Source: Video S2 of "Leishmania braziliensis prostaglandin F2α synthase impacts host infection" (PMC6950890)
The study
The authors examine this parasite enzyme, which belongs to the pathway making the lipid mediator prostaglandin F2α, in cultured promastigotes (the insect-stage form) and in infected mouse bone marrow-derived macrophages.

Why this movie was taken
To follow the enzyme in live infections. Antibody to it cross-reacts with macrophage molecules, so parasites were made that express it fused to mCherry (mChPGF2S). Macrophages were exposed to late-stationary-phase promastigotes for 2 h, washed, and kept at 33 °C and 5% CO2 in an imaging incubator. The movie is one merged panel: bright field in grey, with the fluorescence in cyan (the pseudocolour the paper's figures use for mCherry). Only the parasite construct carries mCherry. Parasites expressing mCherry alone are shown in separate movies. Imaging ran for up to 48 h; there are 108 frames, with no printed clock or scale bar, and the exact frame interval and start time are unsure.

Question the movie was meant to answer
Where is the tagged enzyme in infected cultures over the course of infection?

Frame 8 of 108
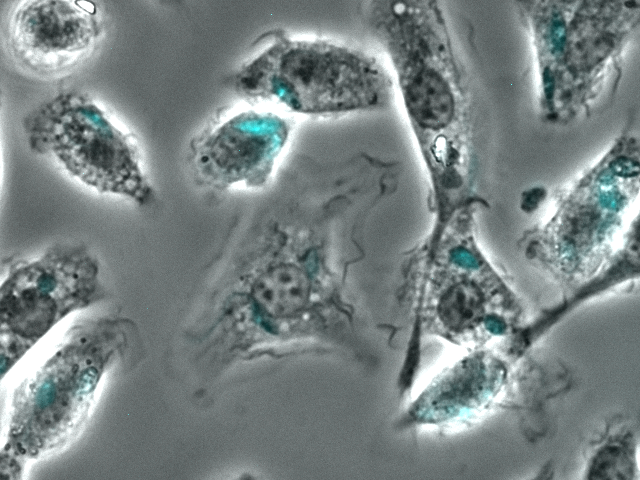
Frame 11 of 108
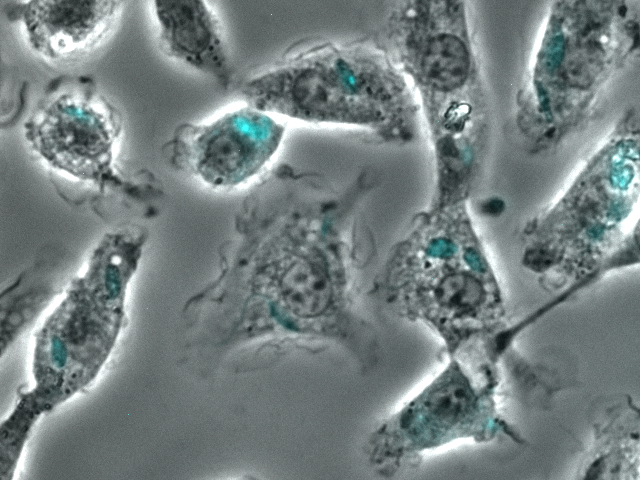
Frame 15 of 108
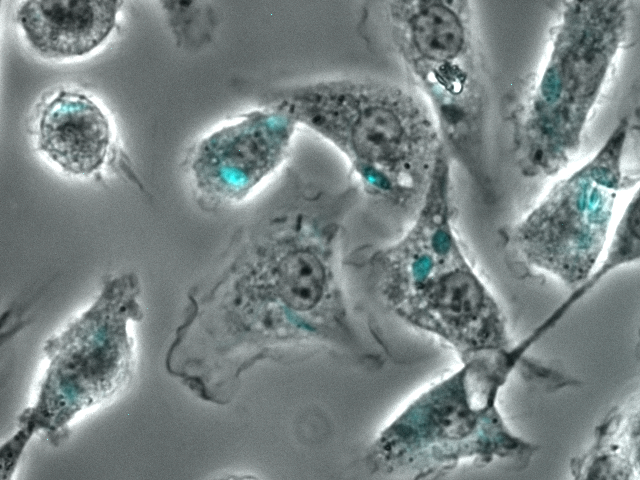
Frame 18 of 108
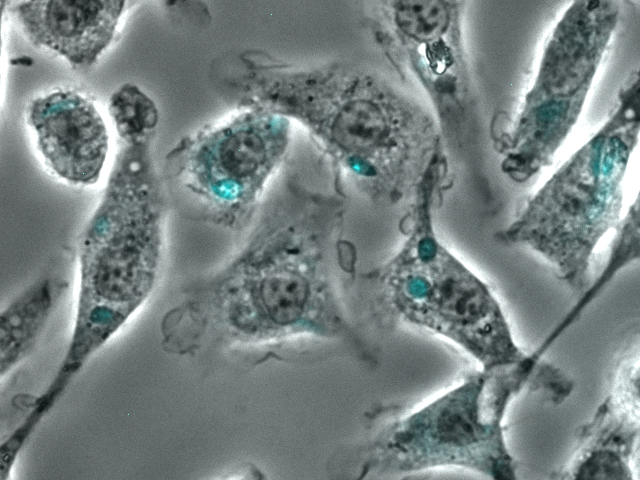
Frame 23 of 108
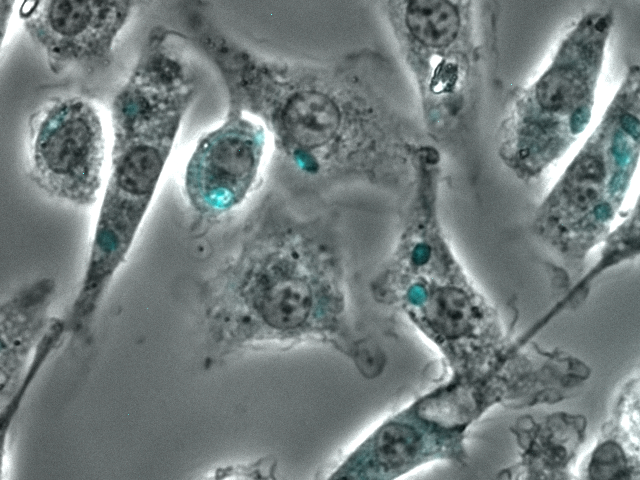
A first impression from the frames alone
The surviving round body may have been round from the start and never divides. Seen: one round, phase-dark body without a visible flagellum persists from about frame 22 to frame 108 with little loss of label, sometimes looking polygonal with a dark rim, while neighbouring parasites in the same host disappear. Rounded, dark labelled bodies are already visible in this host around frames 4-13, when most other parasites are elongated. Inference: if one of these is the survivor, its roundness was not produced by slow conversion during the movie. It could be an early-converted or already rounded form from the stationary culture, a quiescent amastigote, or a condensed dead parasite whose mCherry resists digestion. No division in more than 80 frames fits quiescence or inertness. Identity through the thick-cell interval is not secure.

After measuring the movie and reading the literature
A labelled parasite stays round and never divides
In one macrophage, a fluorescent parasite that already looks round in the first frames is probably the same single round body seen about 32 hours later, but the movie cannot say whether it is resting or dead.

In this infected culture most parasites enter the movie as long, flagellated cells and then fade. One body, in one macrophage, does not. It is still compact and round at the last frame, and the first reader asked whether it had ever been anything else.

What the movie cannot test comes first: there is no viability or stage marker, and the body is hidden in frames 14 and 16-19.

The fluorescence-only companion movie of the same field shows a round body, apart from the elongated parasites and without an attached flagellum, already in frames 1 and 3-6. It is followed less clearly through 8, 10, 11 and 13, and is clear from 20 to 108. Its axis ratio is below 1.3 in 87 of 98 measured frames, and its flux matches across the gap (7401 and 7240). Against continuity, its steps between frames reach 50 pixels for a body of about 16, and it is a little less round early (1.20-1.26) than late (1.06-1.08), so slight rounding is possible. Six of the nine frames above 1.4 lie beside a neighbour; three (5, 26, 57) look like measurement errors. I put round-from-the-start at about 0.8. A sibling that looked round at frame 25 (1.08) and was a spindle at 39 (2.61) shows that single frames can mislead.

It is not seen to divide; the second spot near frames 34-42 is another parasite that drifts in and shrinks. 'Little loss of label' needs softening. It loses about a third of its flux and shrinks from 17.3 to 14.4 pixels. A bright parasite in the left cell loses 73% between frames 29 and 87, yet another sibling loses only about 7% over frames 12-42, so retention alone is not distinctive. At 18 min per frame the movie spans about 32 h.

Its nature is untested. Round, dying promastigotes are known in stationary L. amazonensis cultures and are swallowed by macrophages; a shrinking, inert body fits, and I lean slightly this way. A living resting form is nearly as likely. Absence of division for 32 h proves little when reporter-positive axenic L. braziliensis amastigotes replicate about every 49 h.

The source paper does not follow this body; Fig. 4 includes its host without comment, and Fig. S2 already shows heavy early loss. Contact sheets of two independent fields gave no second example, but nothing there was tracked. The lesson is modest: a round labelled body at the end of such a movie need not have converted during it.

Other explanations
1. Living, early-rounded quiescent or slow form (about 0.35). For: outline and label outlast the flagellated parasites of the same host. No division for 32 h is weak evidence: PMC6908629 estimates 48.8 h replication for reporter-positive axenic amastigotes. Against: no sign of activity; rDNA-driven reporter falls steeply in intracellular L. braziliensis there, so the tag may be old protein. 2. An elongated parasite that rounded in frames 14-19 while the early round body was lost (about 0.12). For: the gap, large steps, flagella crossing the spot at 9-24. Against: round on both sides, flux matches, filaments run on to other parasites. 3. Elongated parasite seen end-on (below 0.05): real in sibling B, unlikely to hold over 87 of 98 frames. 4. Host vacuole or autofluorescent debris (about 0.03): parasite-like signal from frame 1. 5. Display artefact: excluded by the separate fluorescence movie.

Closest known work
Nearest: PMC2684641 (opened): stationary L. amazonensis cultures contain round apoptotic promastigotes, internalised as well as viable ones and not multiplying. Same kind of object; different species, fixed time points. PMC6908629 (opened): L. braziliensis with an 18S rDNA reporter, hardly replicating amastigotes, strong reporter fall; begins from axenic amastigotes, no early-round promastigote-derived body followed. PMC5526552 (opened): L. braziliensis amastigotes as a less active stage. PMC3931630 (abstract only): tag cleavage in lysosomes. Left as new: only a roughly 32 h live track, with a gap, of one such round body.

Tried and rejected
Unguided nearest-peak tracks jumped to brighter parasites; a check crashed; replaced by an anchored path checked by thumbnails. Gaussian fits were unstable near neighbours; replaced by aperture flux and half-maximum shape. Division at frames 34-42 rejected: the second spot is a shrinking spindle parasite that approaches at 24-33. A flagellum on the body at 9-24 was judged unlikely because filaments run on to other parasites, but cannot be excluded in single frames. Unusual label retention as a mark of this body was dropped as a general claim, because sibling A kept about 93% over frames 12-42.

